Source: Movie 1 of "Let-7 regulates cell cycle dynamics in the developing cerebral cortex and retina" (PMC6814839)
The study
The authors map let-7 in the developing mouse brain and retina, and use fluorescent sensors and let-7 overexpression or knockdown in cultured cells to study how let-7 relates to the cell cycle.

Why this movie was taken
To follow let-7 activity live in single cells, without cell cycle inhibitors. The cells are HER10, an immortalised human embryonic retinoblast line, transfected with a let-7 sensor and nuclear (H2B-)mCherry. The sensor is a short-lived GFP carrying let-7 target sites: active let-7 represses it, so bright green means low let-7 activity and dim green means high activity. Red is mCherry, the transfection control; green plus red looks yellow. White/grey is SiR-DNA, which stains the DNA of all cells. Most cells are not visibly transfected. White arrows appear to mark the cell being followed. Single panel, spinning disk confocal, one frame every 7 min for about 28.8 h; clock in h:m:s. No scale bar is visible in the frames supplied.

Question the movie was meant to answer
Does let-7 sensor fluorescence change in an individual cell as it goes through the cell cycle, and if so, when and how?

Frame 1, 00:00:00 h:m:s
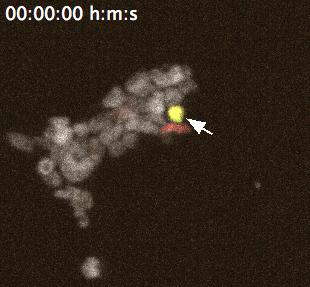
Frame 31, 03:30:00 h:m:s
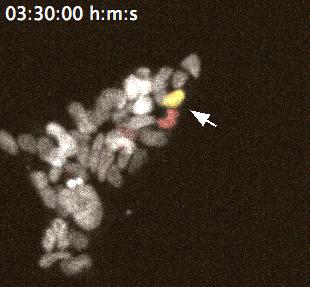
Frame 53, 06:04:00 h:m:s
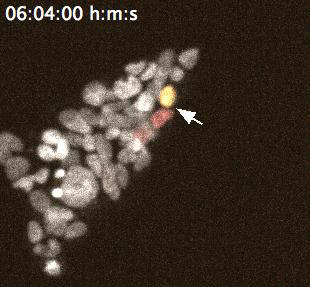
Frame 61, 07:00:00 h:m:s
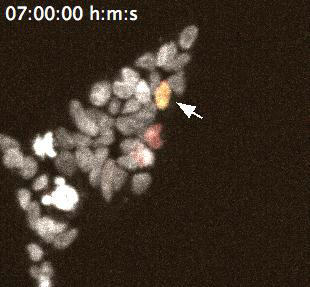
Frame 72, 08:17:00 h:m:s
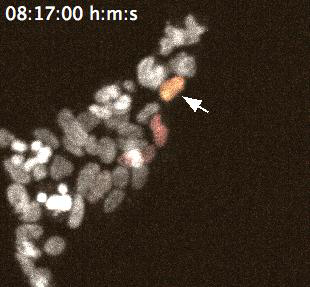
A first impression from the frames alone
Notched or horseshoe interphase nuclei precede failed, multipolar or very slow mitoses. The frames show the giant nucleus as a C or notched disc (about frames 8-15). The multilobed cell is a bright horseshoe (about frames 31-53), the strand cell is lobed (about frame 85), and the H2B-mCherry neighbour is a horseshoe for hours (about frames 163-212). All four then have abnormal mitosis: over six hours condensed with one ring-shaped nucleus afterwards, a split into at least four groups, hours condensed without segregation, and about two and a half hours to align. The arrowed mother, with a smooth oval nucleus, divides in about 90 min. A notch often faces the centrosome and microtubule hub, so the shape could mark extra or clustered centrosomes, polyploidy or a previous failed division. The link to centrosomes is inference, and the four cells were noticed because of their outcome, so selection is a real risk. Interphase shape predicting mitotic fate hours ahead would be useful in any DNA-dye movie.

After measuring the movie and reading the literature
Dented nuclei sometimes, not always, precede failed divisions
Five of seven dented nuclei we could follow to an outcome divided abnormally, but three of those five were picked because of their outcome; among four found independently it was only two, and many smooth nuclei were just as slow, so shape is at best a weak warning sign.

The decisive test, blind scoring of every nucleus before mitosis, was not done, and my automatic shape measure failed its controls. What follows rests on shapes and outcomes judged by eye.

The first reader saw four cells with notched nuclei and said all had abnormal mitoses. At higher magnification the multilobed cell is a clear horseshoe that splits into at least three to four chromatin groups, though not slowly. The strand cell is a horseshoe for about an hour, then stays condensed for hours without anaphase. The mCherry neighbour is a horseshoe for hours and needs over two hours to form a plate, but the film ends before its outcome is clear. The giant cell fails to segregate and leaves mitosis as one ring nucleus, but it had rounded into a disc for the three hours beforehand.

Cells not chosen for their outcome give a mixed answer. In Movie 5 a lobed ring nucleus split about four ways, and in Movie 3 a C-shaped nucleus stayed condensed for about eight hours. But a C-shaped nucleus in Movie 4 and a large notched one in Movie 3 divided into two in about 60 and 84 minutes. Two lobed nuclei showed no mitosis at all. A large nucleus notched just before condensing divided cleanly, while a smooth one gave a three-armed figure. With known outcomes, abnormal segregation followed 5 of 7 notched and 1 of 9 smooth or unlobed nuclei. Without the selected cells it is 2 of 4 versus 1 of 9, which is not significant.

Slowness must be dropped: several smooth nuclei took two to three hours. Dye, verapamil and light may contribute, but Figure 9 shows that Movies 4 and 5 carry let-7 antagomiR and mimic, so treatment is also a confounder, and my pooled counts mix conditions.

The reading I keep is narrow: some large, lobed HER10 nuclei segregate abnormally, and a failed mitosis can itself leave a ring nucleus. Polyploidy is inferred from area; centrosomes are not labelled; no causal role of shape is shown.

Figures 6 and 9 and the supplement follow let-7 and phase lengths, not nuclear shape or failed division. The nearest paper I opened, PMC10822581, describes ring-shaped nuclei as a marker of chromosomal instability; PMC3208627 shows multipolar mitosis in tetraploid cells. This is a weak, partly selected example of a known association.

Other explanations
1. Pure selection: abnormal mitosis is equally common whatever the shape. ~30%. For: 2 of 4 versus 1 of 9 is not significant; clear counterexamples. Against: two independent abnormal cases.

2. Culture-wide slowing by dye, verapamil or light (SiR-DNA 1 uM, verapamil; 7-min imaging over 28 h). Not exclusive of the others; ~60% as a contributor to long metaphases. For: smooth nuclei take 1.9-2.9 h in Movie 5 (179-~203, 170-186, 225-~242, 254-276) and 2.1 h in Movie 4 (7-25), checks. Against or confounding: Movie 5 is the let-7 mimic and Movie 4 the antagomiR, so the treatment could slow mitosis; some cells in the same films took ~1 h. No undyed control exists. Either way slowness is not specific to notched nuclei.

3. Notch marks extra or clustered centrosomes. ~15%, untested. Indentation just before envelope breakdown also occurs in a normally dividing cell (main 208-211), as expected from ordinary prophase microtubule pulling (established knowledge).

4. Dents from neighbours. ~5% for the named cells: the mCherry horseshoe and the Movie 4 notch persist with free space around them. Likelier for crowded cells.

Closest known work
- PMC10822581 (QATS; opened by word search): nearest. Toroidal nuclei are a chromosomal-instability biomarker, found in 80% of screened cell lines (citing Almacellas 2021), and missegregation gives aberrant nuclear shapes (citing Gisselsson 2001). Same: ring-shaped interphase nucleus linked to faulty segregation. Differs: image counting, shape mostly as a result; not shape followed forward to the next mitosis.
- PMC3208627 (opened by word search): live imaging of tetraploid cells; p53 defects raise multipolar mitosis 2-33 fold. Same: tetraploid cells going multipolar. Differs: no shape predictor in passages read.
- PMC6721694 (opened; no match for nuclear shape, lobed, horseshoe, irregular, giant): polyploid cells divide multipolarly after heat stress.
- PMC10766391 (search opening only).
Left as new: only a handful of single-cell sequences from lobed nucleus to abnormal mitosis in HER10.

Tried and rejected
Automatic listing of mitoses gave mostly overlaps and debris, so mitoses were picked from field sheets and the list may be incomplete. First tracker run failed on a threshold bug, repeated in a check. Solidity rejected: positive and negative controls not separated. Not assignable to a shape: main frames 8-15, 38-42 and 63-69 divisions, and a Movie 5 peanut-shaped outline (2-27) that divided in ~84 min; if that outline is one notched nucleus it counts further against the claim. Outcome unclear, left out of the count: main smooth slow cell, mCherry cell, some Movie 5 cells at the edge or film end. Main 208-211 cell left out of the notched group because its notch came only in the last half hour; counting it would lower notched to 5 of 8. A smooth Movie 5 nucleus gave a three-armed figure, counted as the 1 of 9. Movie 2 bright crescent (frame 40) had unclear fate. No duplicated frames (minimum frame difference 7.6).

